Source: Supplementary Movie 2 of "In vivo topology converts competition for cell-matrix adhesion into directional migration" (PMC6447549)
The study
The authors use cephalic neural crest cells of the frog Xenopus laevis to ask how migrating cells integrate different signals from their surroundings, in particular the secreted proteins Semaphorin 3A (Sema3A) and Sdf1, together with the extracellular matrix protein Fibronectin.

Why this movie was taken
It is part of the in vitro tests of Sema3A on whole explants. Pieces of neural crest were dissected from stage 18 embryos and plated on dishes coated with Fibronectin alone or with Sema3A and Fibronectin. No Sdf1 is present here. Layout: four columns, from left to right Fibronectin alone, then Fibronectin plus Sema3A coated at 15, 30 and 60 ng/mL; the two rows are two example explants per condition. Bright field, 10X objective, no fluorescent marker. One picture every 3 min for 8 h; according to the paper's figure legend for this assay, time zero is about one hour after plating. A title text covers the darkened images at the start. No scale bar or clock is seen in the first and last frames.

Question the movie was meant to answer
How do neural crest explants behave over 8 h on Fibronectin, and does coating with different amounts of Sema3A make any difference?

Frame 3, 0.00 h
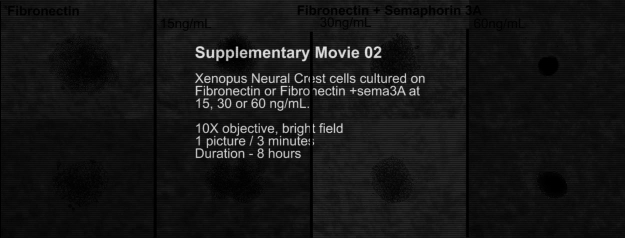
Each explant is a piece of cephalic neural crest, a cohesive group of yolk-laden cells that is beginning to turn migratory. In other work, these cells grip Fibronectin through integrins, mainly α5β1 (PMC4920151), and push out Rac1-driven protrusions. Contact inhibition of locomotion suppresses protrusions where cells touch and favours them at the free edge (PMC2913244), so a group first flattens into a sheet and later disperses. Sema3A, which binds neuropilin–plexin receptors, is known to lower Rac activity and weaken adhesion, and in the embryo it helps keep crest out of forbidden territory. Here it is coated on the dish together with Fibronectin, with no Sdf1 to oppose it, so the test is how much Sema3A the cells can tolerate before Fibronectin no longer supports spreading.

The explants already differ about an hour after plating. On Fibronectin alone they have broad, ragged margins with a few cells at or beyond the edge, so attachment and spreading have begun. At 15 ng/mL they look similarly irregular, though the title hides part of them. The lower 30 ng/mL explant is more compact, yet still grainy and thin enough to pass light. At 60 ng/mL both are small, smooth-edged and opaque, as expected of thick, rounded masses that have barely spread. Initial explant size could contribute, and whether the cells are only delayed is still open.

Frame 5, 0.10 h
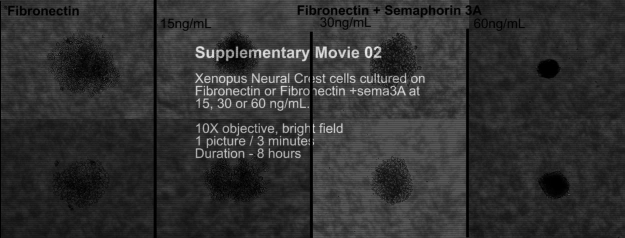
The crest explants on Fibronectin, 15 and 30 ng/mL Sema3A hold their outlines over these six minutes. That fits groups already gripping the substrate, since spreading takes much longer than this. The fading title makes individual rounded cells easier to see, but that is not a cell response. The upper 15 ng/mL explant keeps a dense core inside a grainy rim, so it is still several cells thick at its centre, and its neighbour below has two broad lobes. Both 30 ng/mL explants show distinct cells, which means a thin or loosely packed group but does not yet show that the cells pull on Fibronectin.

At 60 ng/mL, the dark masses shift slightly as whole bodies, and the lower one changes from oblong toward a rounder body with one tapered side, without getting much broader. Specks near the upper mass hold still, so at least that mass really moves and is probably weakly anchored, rocking or sliding with its shape set by cell–cell cohesion rather than traction on Fibronectin. Whether they will eventually attach remains open.

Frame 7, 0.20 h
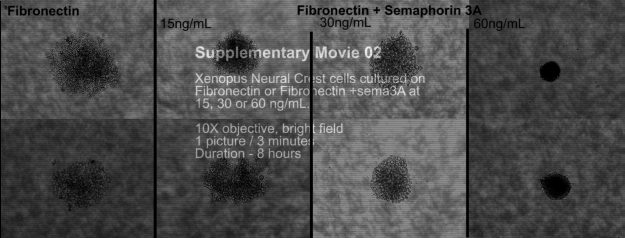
The crest explants on Fibronectin alone, 15 and 30 ng/mL Sema3A remain attached but gain little or no ground in these six minutes. Any broadening of the Fibronectin and 15 ng/mL margins is too slight to separate from the clearing title. The lower 30 ng/mL group keeps its size and a fairly compact outline of small, rounded cells, with no clear protrusions at this resolution, so it shows cohesion more than grip.

At 60 ng/mL, the upper mass becomes more nearly circular, while the lower one keeps a tapered side, and neither spreads. Both edge along as whole bodies; nearby specks stay in place around the upper one, so its movement is not drift of the stage. Cell–cell adhesion and cortical tension probably keep the masses rounded where grip on the substrate is too weak to resist. Rolling could give the same small changes in silhouette.

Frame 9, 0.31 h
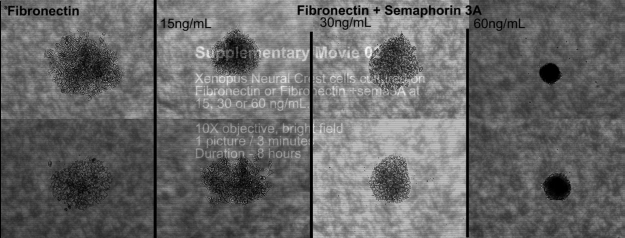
The crest cells on Fibronectin alone are starting to gain ground. Both groups widen slightly but steadily on opposite sides, and a loose cell beside the lower one moves farther from its edge. Margin cells are probably pulling outward through integrin-based grip, though their protrusions are not resolved and the clearing title may exaggerate the spread. The lone cell's displacement is not explained by that fading, but it could be drifting rather than crawling.

At 15 ng/mL Sema3A, the lower group has a few loose cells at its edge but no clear net advance. The lower 30 ng/mL group keeps its size and outline, so its grainy texture still does not show active spreading.

At 60 ng/mL, both masses stay opaque and compact. The lower one loses its tapered side within three minutes, just after 0.20 h, and stays round. So quick a change favours rolling of a weakly held mass, although tension-driven rounding could contribute.

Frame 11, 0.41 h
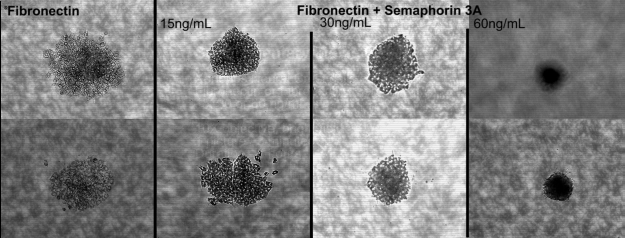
The crest cells on Fibronectin alone keep edging outward: both groups widen slightly, and the loose cell beside the lower one moves the same way in each three-minute step. That steadiness makes crawling more likely, though drift is still possible.

At 15 ng/mL Sema3A, the lower group also broadens a little at both sides before the focus changes, with several separate cells beyond one shoulder. This weak outward movement suggests the low dose leaves enough integrin grip for margin cells to advance, perhaps more slowly. The lower 30 ng/mL group gains at most a sliver at one margin, which becomes angular, so a few edge cells may be starting to pull.

Refocusing makes the 15 and 30 ng/mL cells suddenly look crisp and rounded, so that is not a cell response. Likewise, the upper 60 ng/mL mass blurs along with its background and has not spread. Its partner remains a dark, compact ball, with cell–cell cohesion probably still outweighing traction.

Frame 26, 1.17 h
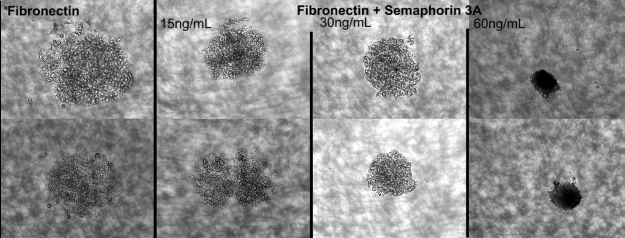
The crest cells on Fibronectin alone have moved from edging outward to spreading as a sheet and beginning to disperse. The upper group enlarges steadily and its dark core evens out, so piled-up cells are probably moving down onto the substrate. Small, angular clusters leave one margin and keep moving away, and a lone cell travels outward on another side. The lower group broadens more slowly.

At 15 ng/mL Sema3A, cells still advance: the upper group widens, loses much of its dark core and sends cells beyond its tip, while a cleft deepens between the lower group's lobes, probably as each spreads independently. At 30 ng/mL, a few cells extend from one corner of the upper group, but both groups gain little area, suggesting weaker traction.

At 60 ng/mL, both masses remain largely opaque but are not still. The lower one slides about a third of its diameter while specks near the upper one hold their places; it lengthens, then becomes compact again, which favours rocking over spreading. Rounded cells now fringe both, and this fringe widens the upper mass's outline by roughly a quarter after about 0.7 h; whether these cells are attaching or being shed is unclear.

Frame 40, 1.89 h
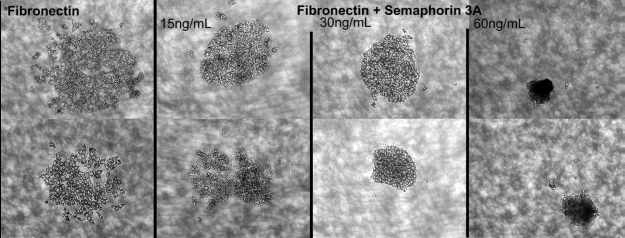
The crest cells on Fibronectin alone are now dispersing. Small clusters and single cells move away from the upper group's ragged margin, and gaps open within both groups. Refocusing sharpens the lower group late on, but gaps were already forming there. In other work, contact inhibition turns colliding crest cells away from each other, which probably drives this.

At 15 ng/mL Sema3A, the upper group keeps widening and thinning, and the lower one's lobes loosen into clusters. At 30 ng/mL, the upper group lengthens slightly and releases a few cells. The lower one gains no area but shifts about a fifth of its diameter past stationary specks, so it has enough grip to move as a unit while cohesion still exceeds traction at its margin.

At 60 ng/mL, the lower mass travels about two-thirds of its diameter and leaves behind two or so joined cells from its fringe; a thin strand seems to link them to it at about 1.6 h before they part. The upper mass sprouts short corners at about 1.6 h, then a dark lobe stands beside a paler, grainy skirt and one cell comes off. Both masses are therefore loosening at their edges, and some cells probably hold the substrate.

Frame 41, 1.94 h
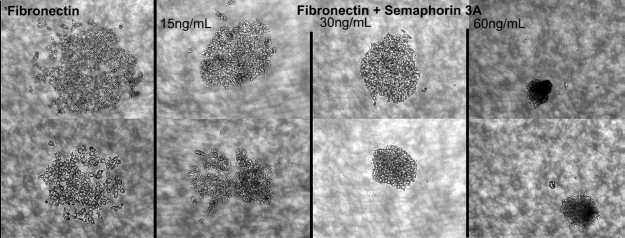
The crest cells on Fibronectin alone keep loosening, with little net advance in these three minutes. Beside the upper group, a detached cluster stays in place but lengthens and bends toward a strand of cells at the margin, so the two now nearly touch. Dispersing crest cells can probably still reach toward and briefly rejoin their neighbours. The group's central gap persists. In the lower group, the cells keep their angular outlines and their gaps, with only small rearrangements, as expected over so short a time.

At 15 ng/mL Sema3A, both groups essentially hold their ground. The lower 30 ng/mL group keeps both its area and its compact outline, consistent with cohesion still winning over traction.

At 60 ng/mL, the upper mass keeps its opaque lobe beside a paler, grainy skirt that draws out a small point, but its overall area does not change. The lower one keeps its grainy fringe without clearly broadening, and its shed pair draws into a compact, rounded shape, suggesting weak grip.

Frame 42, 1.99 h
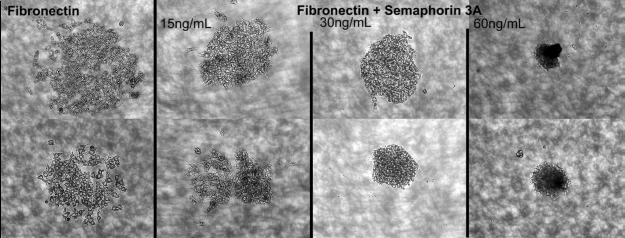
The 60 ng/mL masses have not migrated, despite their large jumps. In the lower field the mass, its shed cells and a nearby speck all shift together by almost the same amount, so the dish was probably repositioned between frames, and the upper field separately. Relative to its shed cells, the lower mass barely moves; it stays about as broad, becoming a little rounder with its cell fringe intact. The shed "pair" now looks three-lobed, so it may include a third cell or have turned, but it still shows no spreading. The upper mass keeps its dense lobe beside a paler, grainy portion, with no gain in area, so some of its cells remain looser or thinner on one side without advancing.

Elsewhere, crest groups hold their ground. The lower Fibronectin group keeps its angular cells and its gaps, and the lower 30 ng/mL group pushes out one blunt corner while its area stays the same, so its margin is being remodelled without spreading.

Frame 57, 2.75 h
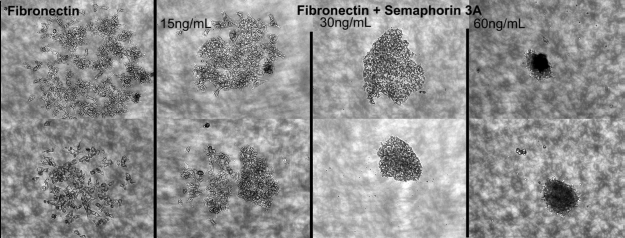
The crest cells on Fibronectin alone are now breaking up as tissues: gaps open throughout the upper group until it is a scatter of islands, and the lower one loosens into small clusters and single cells. Contact inhibition probably drives this, with grip on Fibronectin now outweighing cohesion.

At 15 ng/mL Sema3A, dispersal follows later. The upper group stays a continuous sheet until about 2.5 h, then holes open and its margin frays. In the lower group, one lobe fragments while its partner stays cohesive and lengthens. At 30 ng/mL, both groups change outline but neither breaks up, so cohesion still holds. The upper one only thins toward its centre, and the lower one shifts farther past stationary specks as one body.

At 60 ng/mL, the lower mass travels about half its diameter past a stationary speck, so this is real displacement. Its dark spot evens out and it lengthens slightly, suggesting slow rolling or internal rearrangement; weak traction beneath it is possible. Its shed "pair" is clearly three cells, which unfold from a triangle into a chain and keep turning without flattening. The upper mass also moves, by about half its length past a stationary speck, while its opaque part shrinks within a pale rim.

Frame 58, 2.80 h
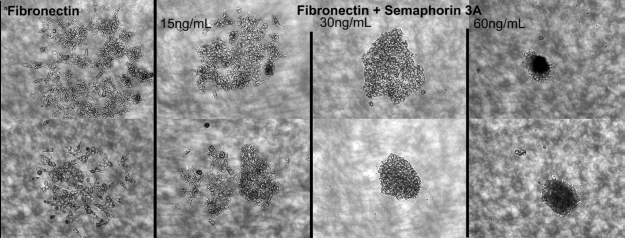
The upper crest group at 30 ng/mL Sema3A has let go of an edge cell. A short strand trailing from one corner three minutes earlier has broken and drawn back toward the group, leaving its end cell separate and rounded. Probably this cell lost its last junctions under modest traction. It doesn't yet mean dispersal, since the rest of the group stays continuous. A second loose cell, at the opposite margin, changes from a flat streak to a ring without moving; refocusing could explain that.

The lower 30 ng/mL group hasn't migrated, although it jumps: nearby specks jump almost equally, so the dish was probably repositioned. The group keeps its area while a side notch smooths out and one end becomes more pointed, so its margin may be remodelling without spreading.

On Fibronectin and at 15 ng/mL, groups keep their gaps with little net advance. Both 60 ng/mL masses remain compact, and the three shed cells stay clustered and unspread.

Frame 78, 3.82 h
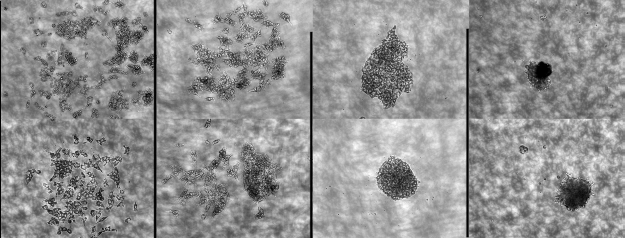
The crest groups at 15 ng/mL Sema3A are catching up with Fibronectin alone. The holes in the upper group join until its sheet becomes scattered islands, so the low dose probably delays dispersal rather than blocking it. In the lower group, one lobe keeps fragmenting while its partner narrows and stays cohesive. On Fibronectin, both groups remain dispersed, with cells regrouping into small dense clusters as well as separating.

At 30 ng/mL, the upper group opens a small gap near its centre from about 2.9 h, but this closes again by 3.8 h, so cohesion repairs the kind of hole that breaks up groups at lower doses. It then draws in one flank and narrows to a pointed tip, losing area after about 3.5 h while a detached cell moves away. Its margin is probably losing grip faster than it gains ground. The lower group rounds up gradually over the hour.

At 60 ng/mL, the lower mass shifts past stationary specks, then rounds with a slightly smaller footprint. Its three shed cells fold back from a chain into a compact triangle. The upper mass's pale skirt widens beside the dense lobe, draws in by about 3.4 h and extends again, so its lower cells may be testing the substrate without holding it.

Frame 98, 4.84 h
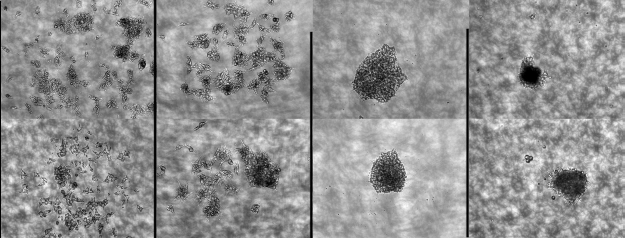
The crest groups at 30 ng/mL Sema3A are contracting into compact bodies. The upper one loses about a fifth of its area: it pulls in its lower tail by about 4.5 h and shortens its pointed tip, while its flank advances past stationary specks. The lower one shifts about a quarter of its diameter, narrows and darkens centrally, probably piling up. Cohesion and cortical tension therefore seem to dominate, but enough grip remains for slow movement as a unit; small corners flare and withdraw without lasting spreading.

On Fibronectin and at 15 ng/mL, cells remain dispersed as islands but gather into tighter clusters with clearer gaps. In other work, crest cells attract one another through C3a (PMC3272547), which could help here. The cohesive 15 ng/mL lobe also thickens toward one end.

At 60 ng/mL, the upper mass moves about half its diameter toward its pale side, past a stationary speck; its dense core comes to sit over the pale cells, which now show on more than one side. Crawling by these lower cells or slow rolling would both fit. The lower mass becomes paler, angular and about a tenth broader by about 4.2 h, then returns to its earlier size, so it does not hold this flattening. Its shed trio jumps closer past a stationary speck, so it too is weakly held.

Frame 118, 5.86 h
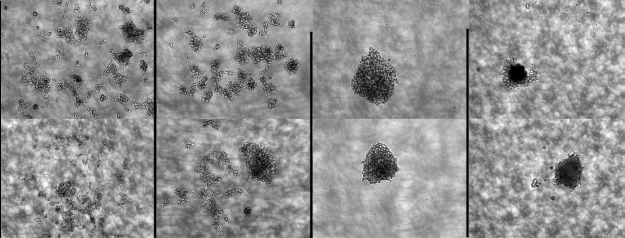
At 60 ng/mL Sema3A, crest cells seem weakly attached but not inert. The shed trio travels steadily from about 5.2 h, several of its own widths past a stationary speck, while its parent mass shifts the other way. Stage drift or a uniform current can't explain that, so weak crawling is plausible. The parent narrows and loses nearly a tenth of its footprint. The upper mass keeps moving the same way, another half of its length past a stationary speck, and from about 5.6 h its pale cells widen from a rim into a skirt on both sides of the dense core. Simple tipping fits this less well; some basal cells may be starting to spread and carry the mass.

At 30 ng/mL, the upper group's side corner withdraws by about 5.7 h and its blunt tip merges into an egg-shaped body. The lower one tapers and moves about a quarter of its diameter as a unit, so cohesion still dominates.

At 15 ng/mL, islands join into elongated clusters and a ring, the cohesive lobe rounds up, and one small cluster condenses into a dark ball. The upper Fibronectin group clusters similarly; the lower one fades, probably through defocus rather than cell loss.

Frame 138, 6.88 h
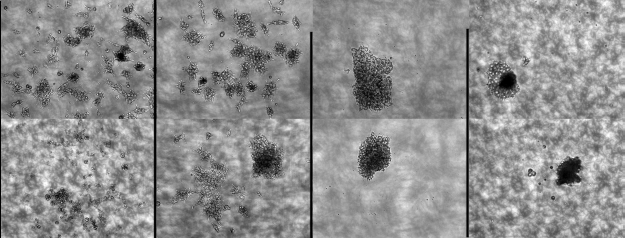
At 60 ng/mL Sema3A, the upper crest group is now spreading, late and from one side. Its pale cells widen steadily into a rounded apron several cells wide, and the group's footprint grows by about two-fifths in this hour. At about 6.1 h a small cluster is left behind at the trailing side. The opaque core follows the apron until about 6.5 h, then stops at the rear edge while the apron keeps going. Basal cells have probably gained enough integrin grip to crawl outward, so even this dose doesn't always block spreading. The lower mass instead darkens, loses about a fifth of its footprint and its margin becomes notched and knobbly, suggesting contraction; its shed trio creeps about its own width.

The upper 30 ng/mL group also reverses its compaction, gaining about a fifth in area: after about 6.4 h its narrow end broadens into a paler, thinner sheet with angular corners. Cells there are probably coming down onto Fibronectin, perhaps as Sema3A's effect wanes. Its partner narrows and keeps moving as a unit.

At 15 ng/mL, the ring breaks into loose clusters after 6.4 h, and the dark ball loosens again while others condense in the upper field, so clustering is reversible. The Fibronectin cells remain dispersed islands, some still condensing.

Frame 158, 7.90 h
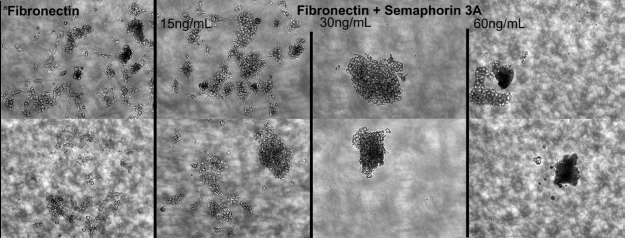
At 60 ng/mL Sema3A, the upper crest group's apron keeps advancing and, from about 7.2 h, opens a gap that leaves two arms of loosely packed cells reaching the field edge. Traction is probably now pulling the sheet apart while the opaque core lags behind. Its partner stays a dark mass that changes outline without spreading, so escape at this dose is neither early nor uniform.

At 30 ng/mL, the upper group broadens sideways while drawing up its lower end. It keeps the area it had regained but adds little, so it is now mainly reshaping. The lower group still moves as a unit and puts out a pale corner from about 7.2 h, probably a few cells flattening onto Fibronectin; at a second corner one cell has drawn out to the point of separating.

The cohesive 15 ng/mL lobe also lengthens and its dark core lightens, while nearby islands merge. Fibronectin cells remain scattered, with some regrouping. So far, more Sema3A delays spreading and favours cohesion, and neither 30 ng/mL group has dispersed; whether its effect truly wanes is untested here.

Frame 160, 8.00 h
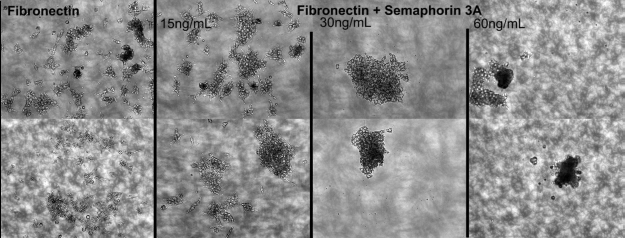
The crest cells end the recording in the states they had already reached, with only small rearrangements in these six minutes. At 15 ng/mL Sema3A, the islands keep their positions and contacts while the largest becomes more angular and an elongated neighbour narrows, so cells are probably still trading cohesion against traction locally. The Fibronectin groups remain scattered, and both 30 ng/mL groups stay continuous.

At 60 ng/mL, the shed trio moves about half its width farther from its parent, past a stationary speck, consistent with weak crawling. The parent's knobby outline changes without spreading. In the upper group, the end of the lower arm draws back slightly while the dense core holds still, probably as unevenly gripping cells pull on one another.

Across these few explants, Sema3A delays spreading and preserves cohesion, clearly at 30 and 60 ng/mL and more mildly at 15. Bright field cannot show whether reduced adhesion, reduced Rac activity or both is responsible.

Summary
Cephalic neural crest migrates when traction on Fibronectin overcomes the adhesion and tension holding cells together. In other work, integrins provide the grip, Rac1 drives protrusions and contact inhibition separates cells, while Sema3A lowers Rac activity and adhesion.

On Fibronectin alone, groups edge outward by 0.3–0.4 h, spread and shed cells by 1.2–2 h, and break into islands by 2.75 h. Later some islands condense again. At 15 ng/mL the upper group spreads as a sheet until about 2.5 h and is scattered by 3.8 h. The lower one splits its behaviour: one lobe fragments and the other stays cohesive. At 30 ng/mL both groups stay continuous for 8 h. The upper one spreads modestly until about 3.5 h, contracts by about two-fifths until 5.6 h, then regains about a third; a small central gap opens and closes again. The lower one keeps nearly constant area but travels more than its own diameter as a unit. At 60 ng/mL both start as opaque, rounded masses that move over the substrate, fringe and shed a few cells. From about 5.6 h the upper one sends out an apron, which opens into two arms from 7.2 h, while the lower stays compact. Cohesion probably dominates wherever grip is weak.

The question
On Fibronectin, crest explants spread and then disperse into islands and single cells. Sema3A makes a difference that grows with dose: mild delay at 15 ng/mL, no dispersal at 30, and little spreading for about five and a half hours at 60. The 1.99 h frame shows the difference in spreading, and 4.84 h the contrast between scattered and compact groups. The 8.00 h frame shows that it persists, but with one late escape at 60 ng/mL.

The movie answers partly: the trend is clear, but only two explants represent each condition. The 60 ng/mL explants already look smaller and denser at 0.00 h, so starting size or earlier attachment could contribute. In a sister recording from the same paper, however, a larger and a smaller explant at 60 ng/mL both fail to disperse, and 15 ng/mL explants stay more cohesive than here, so the low dose varies. An independent study also found that crest explants do not disperse on 60 ng/mL Sema3A, acting through Rac1 (PMC8714065). Mechanism cannot be read from bright field.

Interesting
First, the upper 60 ng/mL group spreads late and from one side, after travelling about its own length toward that side, and leaves its dense core behind. Basal cells may remodel the coating, deposit matrix or lose Sema3A sensitivity. The spreading is clear, the cause a guess. Staining the coating over time, and plating fresh explants on aged coatings, would separate these.

Second, the 30 ng/mL groups compact, close a gap and move as units; the lower one passes stationary specks through most of the recording. Intermediate grip may favour cohesive movement over dispersal. The compaction and travel are clear, the balance of forces a guess. Traction force microscopy, with N-cadherin or myosin inhibition, would test it.

Third, dispersed cells on Fibronectin and at 15 ng/mL regroup into dense clusters, some of which loosen again. This could reflect C3a co-attraction (PMC3272547), persistent junctions or declining grip. Regrouping is fairly certain, but death within dark clusters is not excluded. Blocking C3a receptor, labelling single cells and adding a death reporter would distinguish these.

